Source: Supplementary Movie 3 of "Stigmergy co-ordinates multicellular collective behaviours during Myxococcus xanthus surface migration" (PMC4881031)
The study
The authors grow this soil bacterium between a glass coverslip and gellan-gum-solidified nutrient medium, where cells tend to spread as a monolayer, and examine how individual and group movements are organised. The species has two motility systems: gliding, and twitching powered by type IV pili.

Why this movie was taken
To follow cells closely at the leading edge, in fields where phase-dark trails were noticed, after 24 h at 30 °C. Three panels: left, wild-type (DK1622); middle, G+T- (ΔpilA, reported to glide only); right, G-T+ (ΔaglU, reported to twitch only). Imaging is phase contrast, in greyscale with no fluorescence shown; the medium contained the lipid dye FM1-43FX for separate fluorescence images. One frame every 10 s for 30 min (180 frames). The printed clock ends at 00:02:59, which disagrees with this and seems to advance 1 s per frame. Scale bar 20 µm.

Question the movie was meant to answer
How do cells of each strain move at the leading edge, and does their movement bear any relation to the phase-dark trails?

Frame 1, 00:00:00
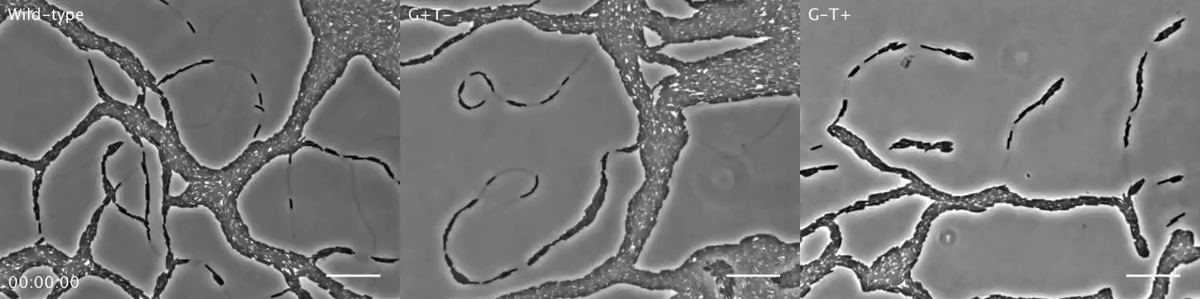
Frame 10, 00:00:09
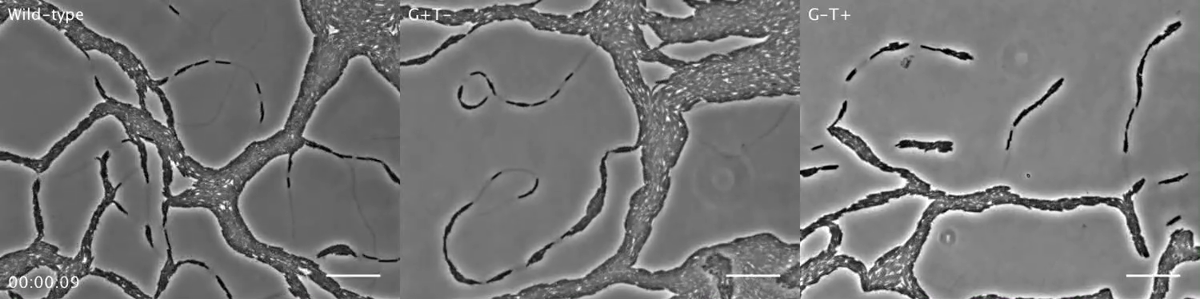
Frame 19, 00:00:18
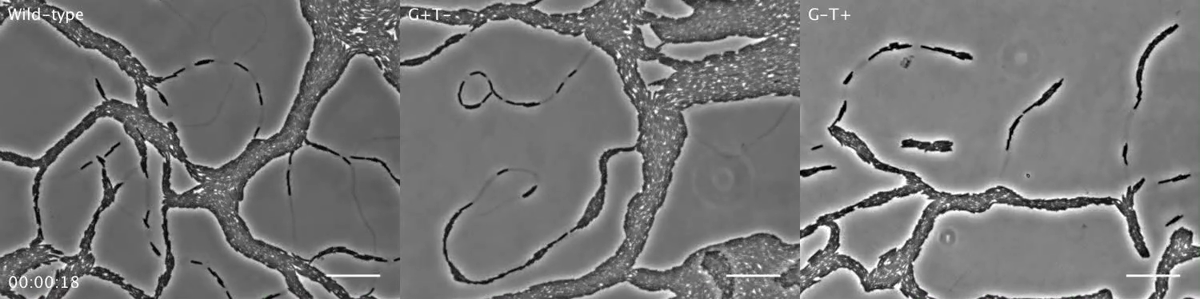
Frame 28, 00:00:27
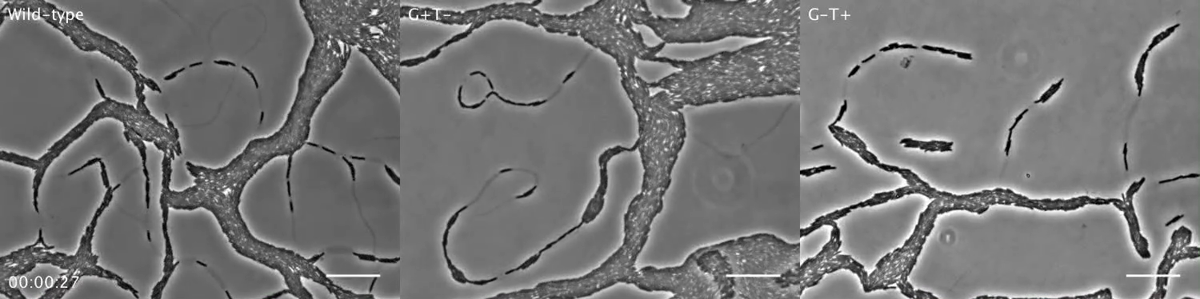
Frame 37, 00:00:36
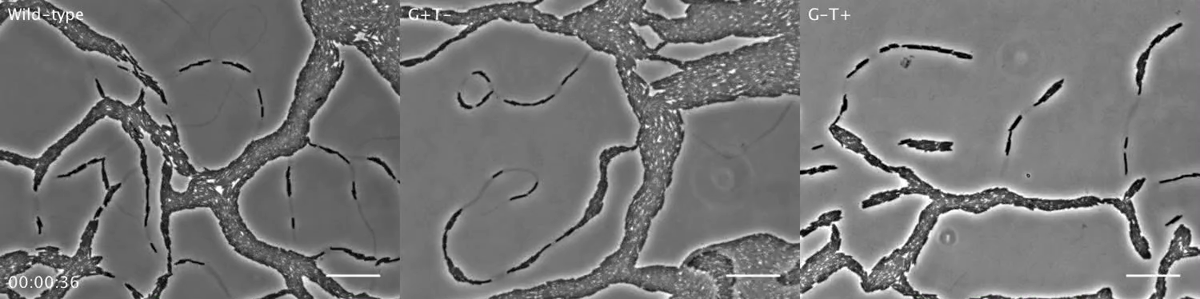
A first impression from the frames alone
One diagonal line serves as a bridge, an out-and-back path and a completed crossing, separated by minutes without traffic. Seen: a side branch occupies the diagonal at frames 1-6 and withdraws by 16, leaving a dark line. A pair enters at 70-79 and backs out by 87-89. The line is then empty until a cell enters at about 123-126 and reaches the cluster by 139-147. The line stays visible when empty. This shows a line where cells had just been, with repeated later use. Inference: the mark stores a route for minutes. Turning back once and crossing once shows that the mark does not set the direction of travel.

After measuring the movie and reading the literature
Empty bacterial trail is reused minutes later
In one wild-type Myxococcus field, a faint line left by departing cells stayed visible and empty for about 9 and then 5-6 minutes, and was re-entered twice from the same end, once going to the far end and back and once crossing into the cluster.

Myxococcus cells crossing gel leave faint phase-dark trails. The reader saw one trail used three times with empty minutes between. That sequence is real. Whether the mark itself caused the reuse cannot be tested on these movies.

Cells bridged the diagonal in frames 1-5, the chain broke, and its cluster half retracted by 15, leaving a bare line. The centre stayed empty for 9.0 min. One cell or two overlapping cells then left the file, reached the cluster margin at 79-81 and backed out by 88. After 5.5 min a single cell entered from the same end and merged by 143. Inward speeds of about 4 µm/min match the paper's isolated wild-type cells. Three corrections: the first visitor may be one or two cells, it turned at the far end, and the opening event was half a broken chain.

Artefacts do not explain it. Drift is negligible, parallel lines are near zero, and the mark survives each codec refresh. Empty-window pixels never fall below 83, while cells are below 75. Apparent slow darkening is partly compression lag.

Does the mark recruit? In this wild-type panel, 17 of 25 entries into gel empty for at least 5 min were mostly on earlier path, which was 9% of the available area. Five were mostly on new gel, so unmarked entry happens, and at 8 min only 8 of 16 were on old path. Per-pixel entry was about 24-25 times that of shifted, unvisited gel. In Movie 2 the same ratio falls from about 15 to 6 between 3 and 10 min, against a lasting memory. One Movie 2 line, picked for heavy reuse, was recrossed end to end 4 of 4 times after 4-11.5 min empty, three one way and one the other. Events share lines and fixed junctions, so this is support, not proof. In G+T- only 3 of 6 events at 5 min were on old path, and G-T+ had one; I claim nothing there.

That the mark does not set direction is weak here: both re-entries came from one end, and the only reversal was at the other.

The paper already states the central claim. Supplementary Fig 4A happens to show this very line, and Fig 4B shows it stained for lipid. Fig 5 and Supplementary Figs 3 and 5 show trails elsewhere or another feature. The nearest outside paper I opened already calls trails an orientation memory. What remains is the timing of one line and a rough entry count. Lipid, polysaccharide, slime and furrow cannot be separated by phase contrast. This illustrates the paper's conclusion and is not a new finding.

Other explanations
1. Furrow alone steers, matrix incidental, about 0.35 as the main cue: the paper measures 41 nm furrows for single cells (Fig 6). Untested here.
2. Fixed junction geometry, persistence along an axis, or pili pulling from the cluster, with the mark incidental, about 0.15: cannot be excluded with 2 re-entries. Against: cells track the curved line, and the shifted-mask control at equal distance band is entered far less.
3. Codec ghost, halo or drift, under 0.03: survives refresh frames, controls near zero, and the line is in the independent Fig 4A still.
4. Faint hidden cells, under 0.02: contrast numbers above.
5. Chance, under 0.05, given 17 of 25 entries on 9% of area, though events are not independent.

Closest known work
PMC4881031 (source, opened): same trail-following and stigmergy claim, same field, same line pictured. Left over: timing of the empty intervals and an entry-rate count.
PMC4550276 (opened by passages), nearest outside paper: states that cells follow their own trails after reversal and reorient onto others' trails, and calls trails an orientation memory. Same idea including retracing; it is a simulation without a single-line history.
PMC3721248 (opened by passages): membrane material in slime trails; cites Burchard 1982 for trail following (not opened).
PMC4880591 (opened by passages): review of trail stigmergy reinforced by traffic.
PMC5253354 (opened by passages): made furrows direct other species, so topography alone can guide.
PMC2230681 (abstract only): model with slime-trail interactions.

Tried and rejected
Slow darkening while empty (2 to 8 grey levels, frames 15-61): partly codec lag, and halos change; not claimed. Darkening by traffic (7.9 at frame 61, 10.7 at 91): contradicted by 11.1 to 8.7 after the next passage. G-T+ entry test in the main movie: 2, 1 and 0 events at 3, 5, 8 min gaps, untestable. G+T-: 11 of 14 mostly on old path at 3 min, but only 3 of 6 at 5 min and 1 of 4 at 8 min, so no claim for that strain beyond the paper's. Fast exit at about 9 µm/min as pilus pull: one event. Movie 2 gaps first estimated as 5-14 min; the interior-only recount gives 4, 7.5, 8 and 11.5 min before the four crossings; a fifth entry at 125-132, after 3 min, came in mid-line and is not counted.

